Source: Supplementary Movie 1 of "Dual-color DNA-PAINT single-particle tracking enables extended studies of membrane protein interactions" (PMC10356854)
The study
The authors develop a two-colour form of DNA-PAINT single-particle tracking. A protein carries a DNA docking strand, to which short dye-bearing imager strands from solution bind and unbind. They test it on artificial membranes and on live cells.

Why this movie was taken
It belongs to the cell-free protein dimerization assay. Purified His-tagged FKBP(F36V)-SNAP, made in E. coli, is anchored on a supported lipid bilayer; there are no cells. Equal amounts carry one of two orthogonal docking strands, read out by Cy3B or ATTO643 imagers. The paper's schematic shows Cy3B in magenta and ATTO643 in green; the movie legend does not repeat this. The legend says the proteins are in monomer-dimer equilibrium; the agent is not named, but is probably the ligand AP20187. White circles are added by the analysis and mark colocalization events (threshold in the methods: 300 nm). Single TIRF view with both channels overlaid. Legend: 40 ms exposure, replayed at 25 fps; printed clock 0.00 to 39.92 s. About half of the file's frames are distinct, so the real step may be about 80 ms (unsure). Scale bar 10 µm.

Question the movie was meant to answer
How do the magenta and green spots move relative to each other, and where and for how long, if at all, are they found together?

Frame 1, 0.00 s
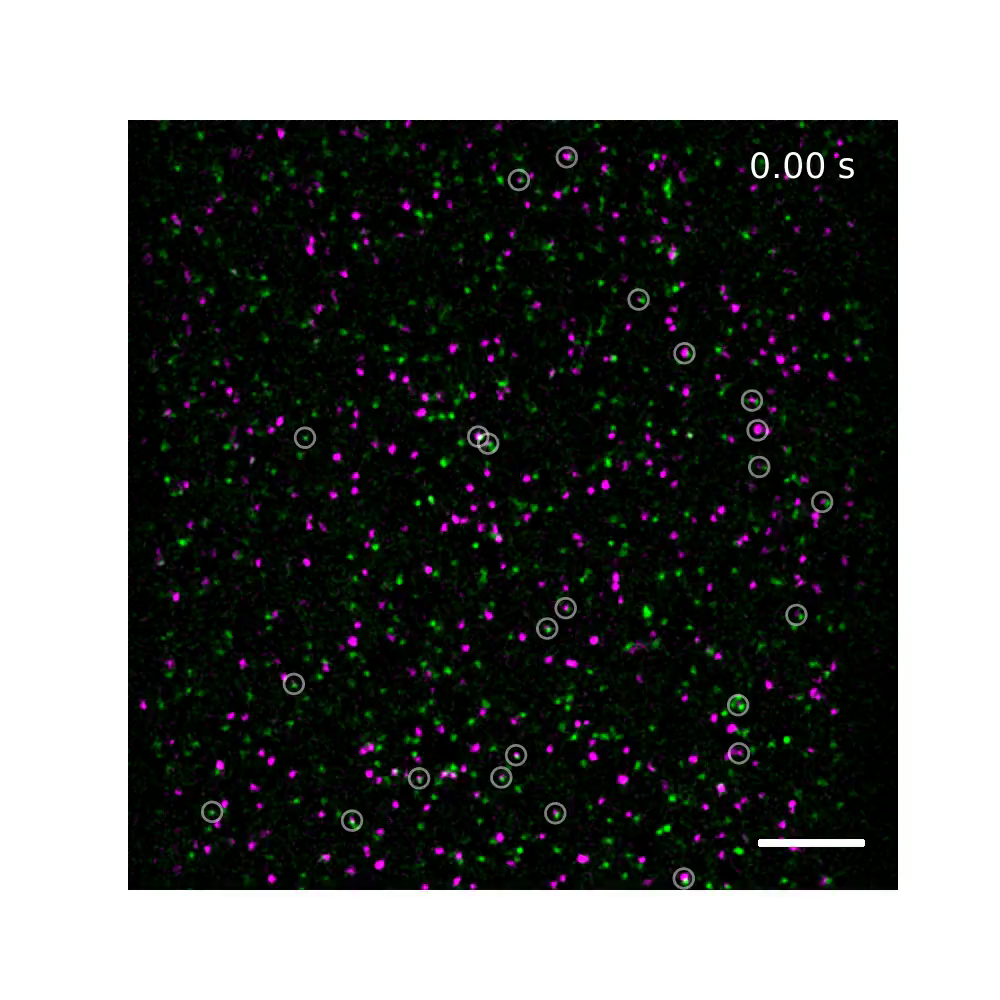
The system is a minimal cell-free membrane in which FKBP(F36V)-SNAP, held by its His-tag on a fluid lipid bilayer, should diffuse in two dimensions and meet partners by collision. In other work, the bivalent ligand AP20187 bridges two copies of this kind of FKBP domain (PMC3764494). The agent is unnamed here: AP20187 is a guess, and the legend of the paper's Movie 3 names anti-SNAP antibodies, which would bridge the tags instead. Each protein carries one of two docking strands, so a spot reports a protein with imager bound. If pairing ignores the strand, only about half of dimers carry both strands, and an empty strand hides others. The test is whether Cy3B- and ATTO643-labelled proteins travel together, and for how long before they separate or an imager is lost.

At the start, the bilayer holds hundreds of mostly separate proteins of both kinds, scattered without large clusters, as expected for a dilute monomer-dimer mixture. Cy3B spots (assigned from the schematic) look brighter; ATTO643 spots are fainter and harder to count. About two dozen circles mark candidate pairs, some with clearly overlapping signals, others with one label barely visible. At this density several proteins should lie within 300 nm by chance, so these are not all dimers. One frame shows proximity; only shared movement over successive frames can support binding.

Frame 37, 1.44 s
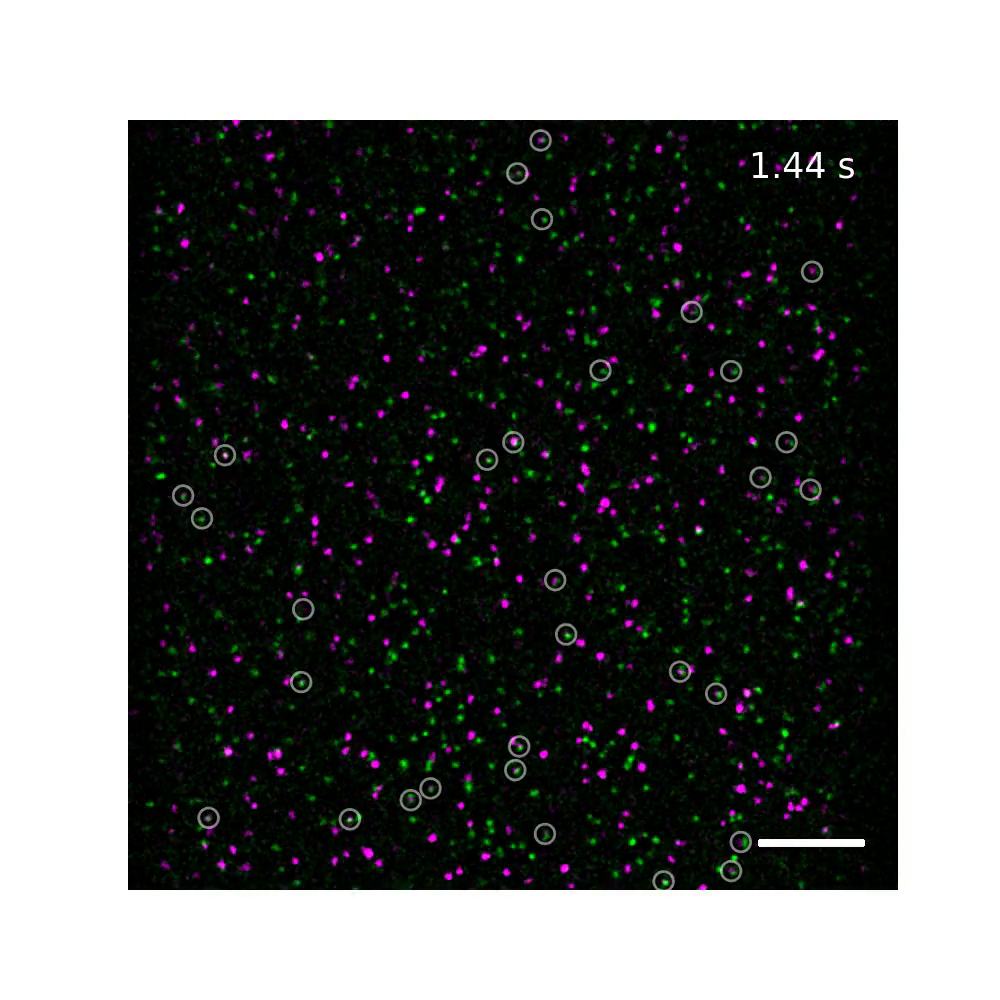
The mobile proteins reshuffle across the bilayer, as expected for free two-dimensional diffusion, while a minority of Cy3B/ATTO643 pairs stay together long enough to look bound. The clearest pair is the brightly overlapping one near the centre. It appears to wander together to a position about 3 µm away by 1.44 s, although its circle is not always centred on it. That shared path makes a dimer much more likely than a chance crossing, since independent proteins should drift apart within a fraction of a second.

Several pairs in the lower half recur within roughly 1 µm of their starting points, some losing their circle briefly. They could be slower dimers or proteins caught on bilayer defects, and a gap could mean imager exchange or missed detection rather than dissociation. Other pairs vanish within about half a second, which fits encounters, unbinding or imager loss equally well. Circle numbers fluctuate from the low twenties to about thirty, so net dimer formation is not shown.

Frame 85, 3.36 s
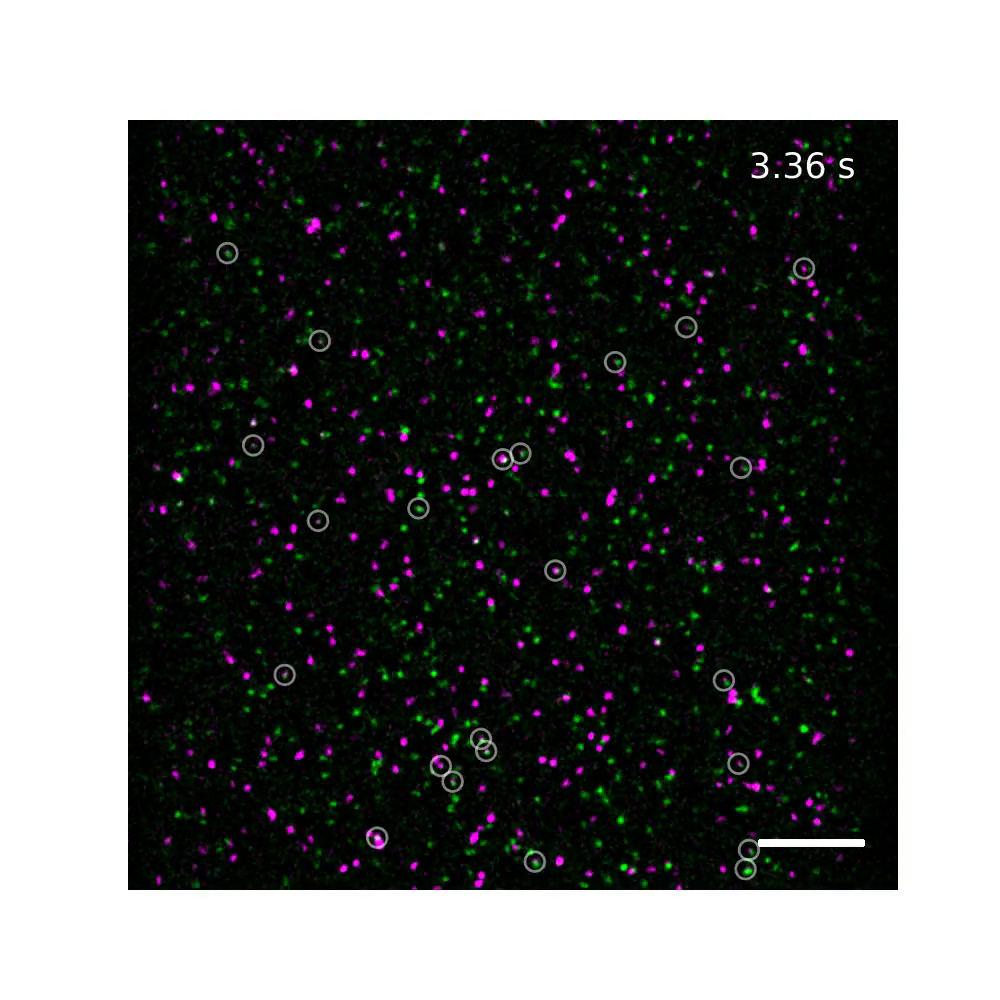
Two Cy3B/ATTO643 pairs now outlast a chance encounter, while most proteins around them keep diffusing and reshuffling. The central pair stays overlapped at each sampled moment, wandering back and forth and ending about 2 µm away, so it has probably lasted over 3 s. A second pair near the lower left moves about 3 µm in the same 1.9 s with its circle retained; shared displacement like this favours a mobile dimer over two labels trapped at one site.

In contrast, a pair farther left barely moves (under 1 µm) and loses its circle between 3.04 and 3.36 s. It may have sat on a bilayer defect, and dissociation cannot be told from imager loss. Most other circles are shorter-lived or intermittent, and some overlapping spots go unmarked, so circles neither prove nor exhaust dimers. Their number falls to about 23, within earlier fluctuations, consistent with equilibrium but not proving it.

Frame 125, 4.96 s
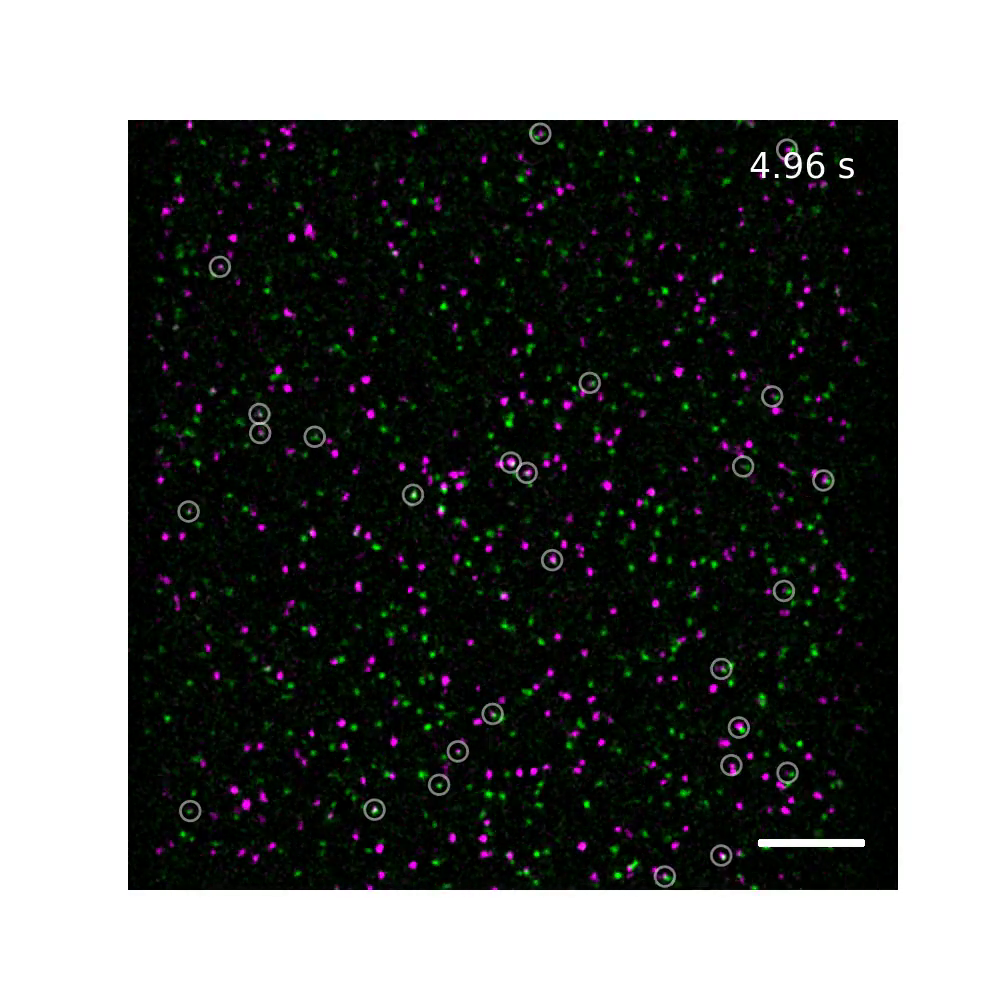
The longest-lived Cy3B/ATTO643 association persists while surrounding proteins reshuffle and shorter associations come and go. The central pair is circled at every sampled moment, so it has probably held for nearly 5 s. It now stays within roughly 1 µm, having ranged 2–3 µm before; this could be chance in a random walk or brief confinement. A fainter pair about 10 µm below it is also repeatedly marked and wanders about 2 µm, which favours a mobile dimer if it is the same pair throughout.

The mobile lower-left pair becomes ambiguous: by 4.48 s two circled pairs lie about 2 µm apart, and by 4.96 s only one remains. Dissociation, imager loss and identity swapping all fit. A pair above the scale bar loses its circle, then regains it less than 1 µm away, suggesting a slow or trapped pair with interrupted detection.

Circle counts swing between about 23 and 35 without a trend, too quickly to read as net dimerization.

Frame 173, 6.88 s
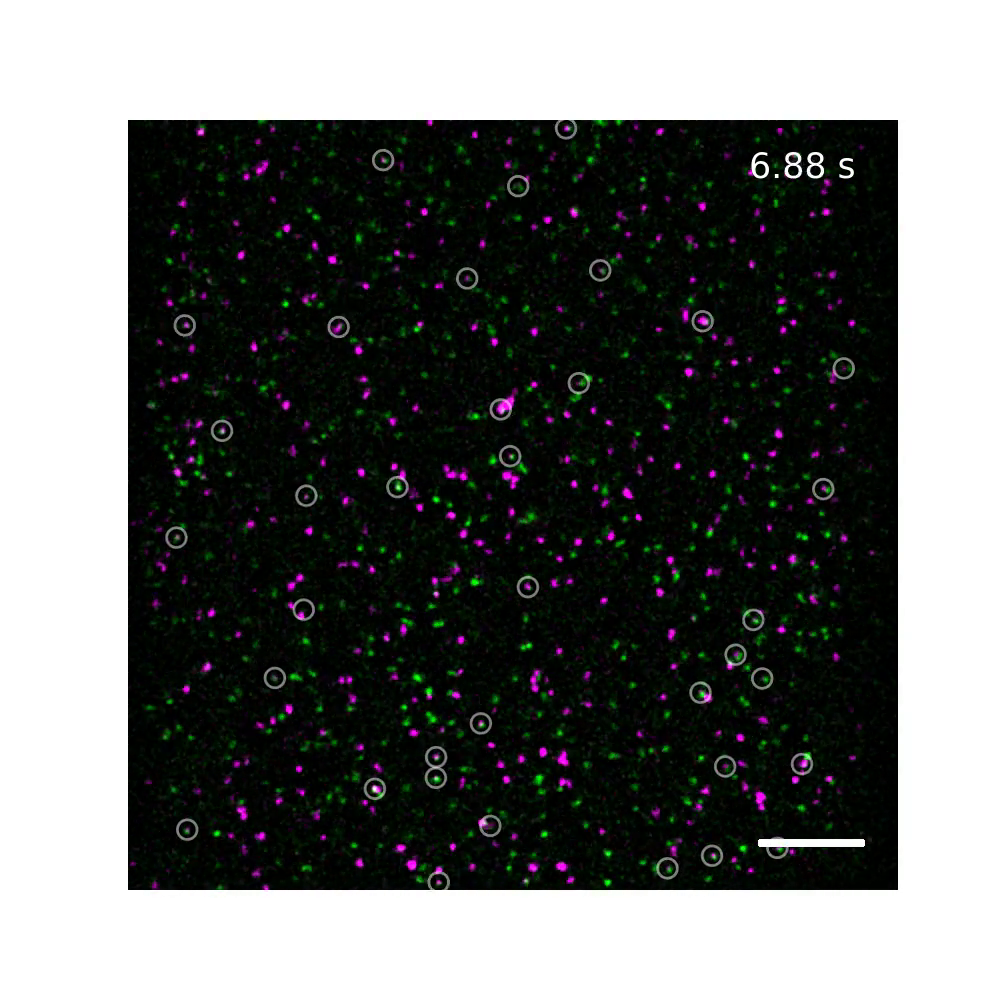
Some Cy3B/ATTO643 associations outlast the reshuffling around them, now with contrasting mobility. The central pair, still for a while, has probably moved up about 5 µm in 1.9 s, which argues that its earlier confinement was temporary. A second pair lay 1-2 µm away at the start, so identity exchange is possible; by 6.88 s a bright Cy3B cluster also touches the likely central pair. The fainter pair below it drifts over 3 µm and misses a circle once before being marked again.

Other pairs, one near the right edge, one in the lower centre and one left of the scale bar, are circled at every sampled moment yet stay within about 1.5 µm. Two membrane anchors should slow a dimer, but this range more likely also reflects bilayer defects.

The lower-left pair's labels remain overlapped during one circle gap, so that gap was missed detection, not dissociation. Circles rise from 27 to about 36, roughly the top of the earlier range, so net dimerization remains unproven.

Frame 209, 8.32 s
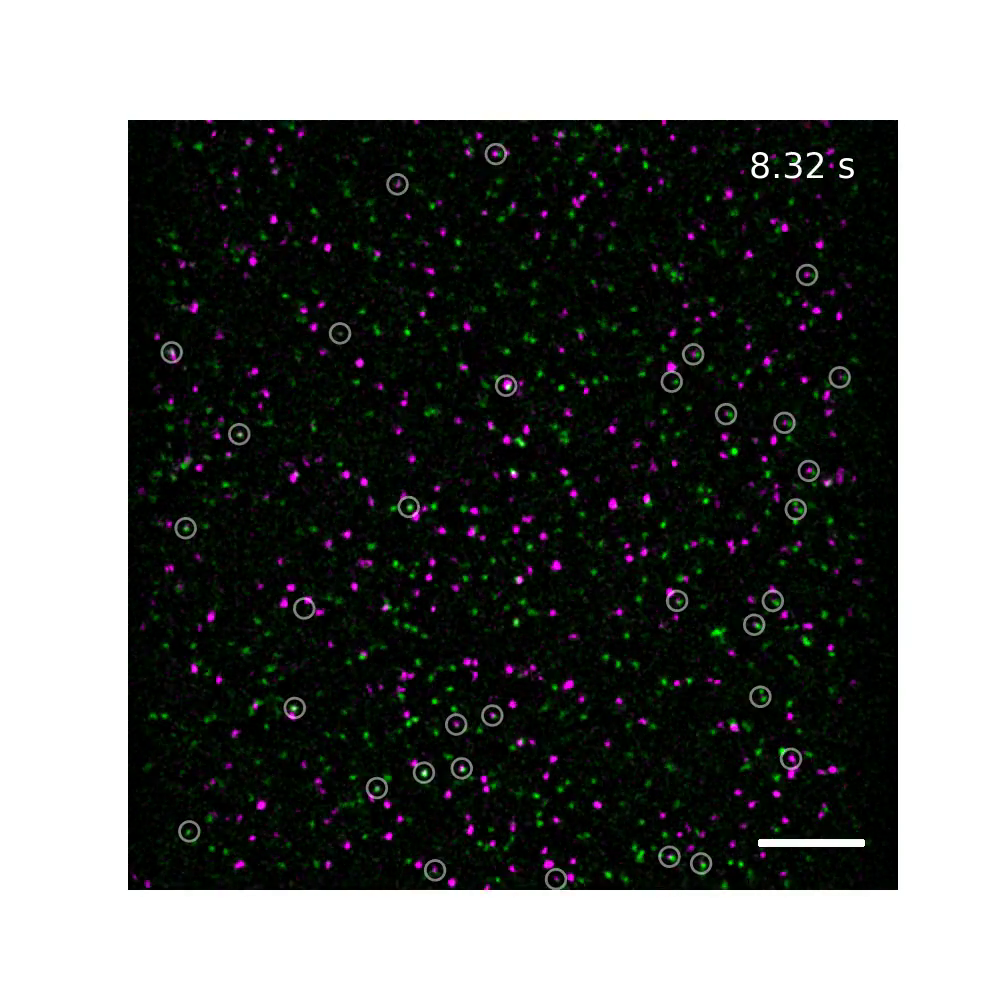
The clearest result is that Cy3B/ATTO643 pairs can pass near each other and separate as intact units. In the lower left, two pairs lie about 1.5 µm apart at 7.60 s, then spread to about 3.5 µm by 8.32 s, both marked at every sampled moment. That fits two mobile dimers, although a swap of identity when closest is possible.

The likely central pair stays marked throughout while drifting about 2 µm. The Cy3B cluster touching it has broken up by 7.12 s, so it was probably a brief crossing, not a larger assembly. A pair near the right edge shifts gradually by about 2 µm, which argues against a fixed bilayer defect there.

Two marked sites farther left start and end almost in place, but differ in between. One never leaves a spot about 0.2 µm wide and encloses almost no visible signal, so it is better read as a stuck or spurious detection. The other keeps still to 7.60 s, then is marked about 1 µm away at 7.92 s before returning, so it is a slow or mismatched pair, not a fixed point. Conversely, overlapping labels below the central pair go unmarked at 8.32 s. Circles dip, then return to about 33, giving no sign of net dimerization.

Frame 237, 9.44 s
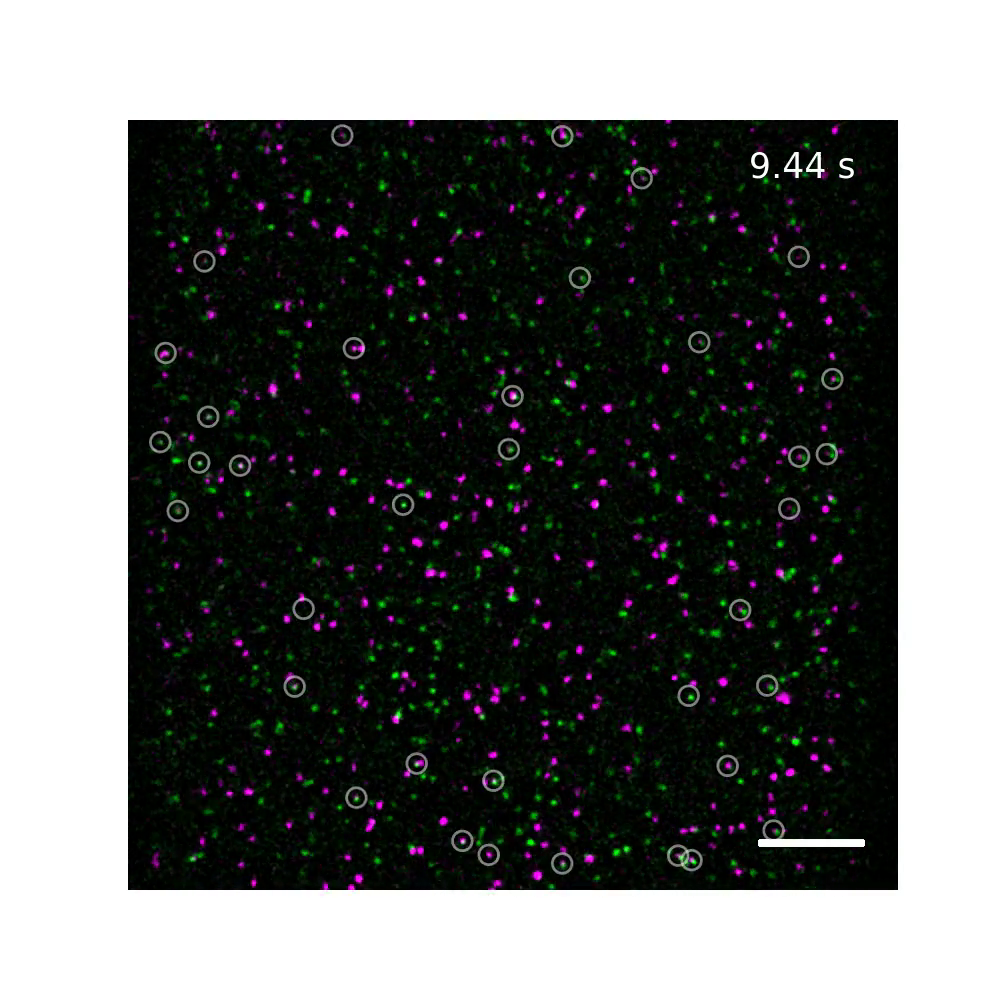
The bilayer continues to show mobile Cy3B/ATTO643 pairs that disperse as units. The two lower-left pairs are now about 7 µm apart, up from 3.5 µm. The right-hand one is circled at every sampled moment as it moves about 3 µm, which strengthens the two-dimer reading. Its partner loses its circle between 8.64 and 8.88 s and regains it nearby by 9.12 s. Return so close favours interrupted detection over dissociation and rebinding, though a swap is possible.

The likely central pair misses its circle once but stays within about 1.5 µm, so its association has probably lasted over 9 s. By contrast, two neighbouring lower-centre pairs lose their circles, one by 8.88 s and the other by 9.28 s; unbinding and imager loss both fit.

Left of the scale bar, two pairs approach from 3 to about 1.3 µm, so their labels could soon be mismatched. The nearly signal-free circle farther left has not moved, which supports a spurious detection. Circles fluctuate between roughly 26 and 36, without evidence of net dimerization.

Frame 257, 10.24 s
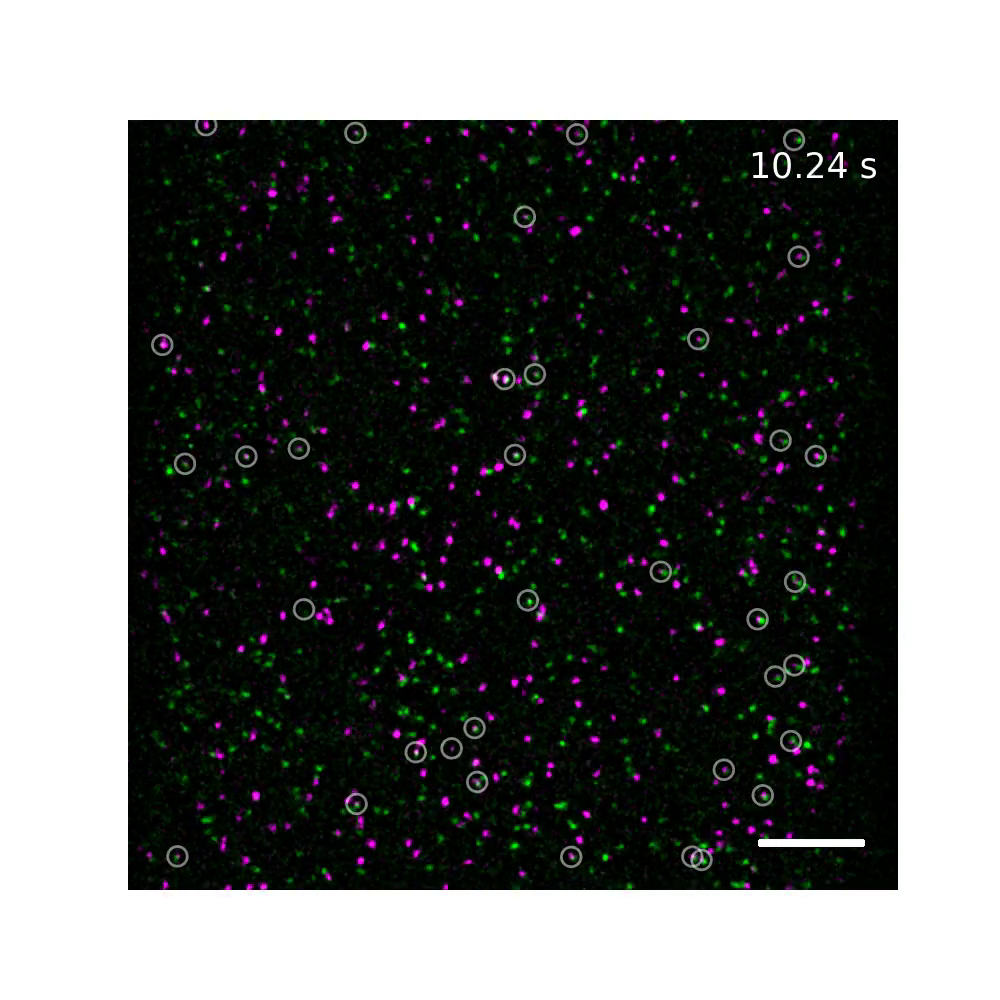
Cy3B/ATTO643 pairs keep meeting and parting without merging. In the lower right, two pairs close from about 3 µm at 9.84 s to 1.3 µm at 10.08 s, then lie 2 µm apart. That fits mobile dimers passing each other, though a partner or identity swap remains possible. The two pairs left of the scale bar stay within 1–2 µm and share a single circle at 10.08 s before two return, so their identities are now uncertain.

The central pair is circled in every 80 ms step here and drifts about 2 µm in small moves, which extends its association past 10 s. A second, unmarked overlap comes within 1 µm of it at about 10.24 s, so a brief partner swap cannot be excluded, but the bright Cy3B/ATTO643 pair itself never comes apart. The two lower-left pairs each miss one circle but return within about 1 µm, favouring interrupted detection over dissociation.

The nearly signal-free circle farther left remains fixed, unlike a freely diffusing dimer. Circle counts range from about 28 to 36, again without evidence of net dimerization.

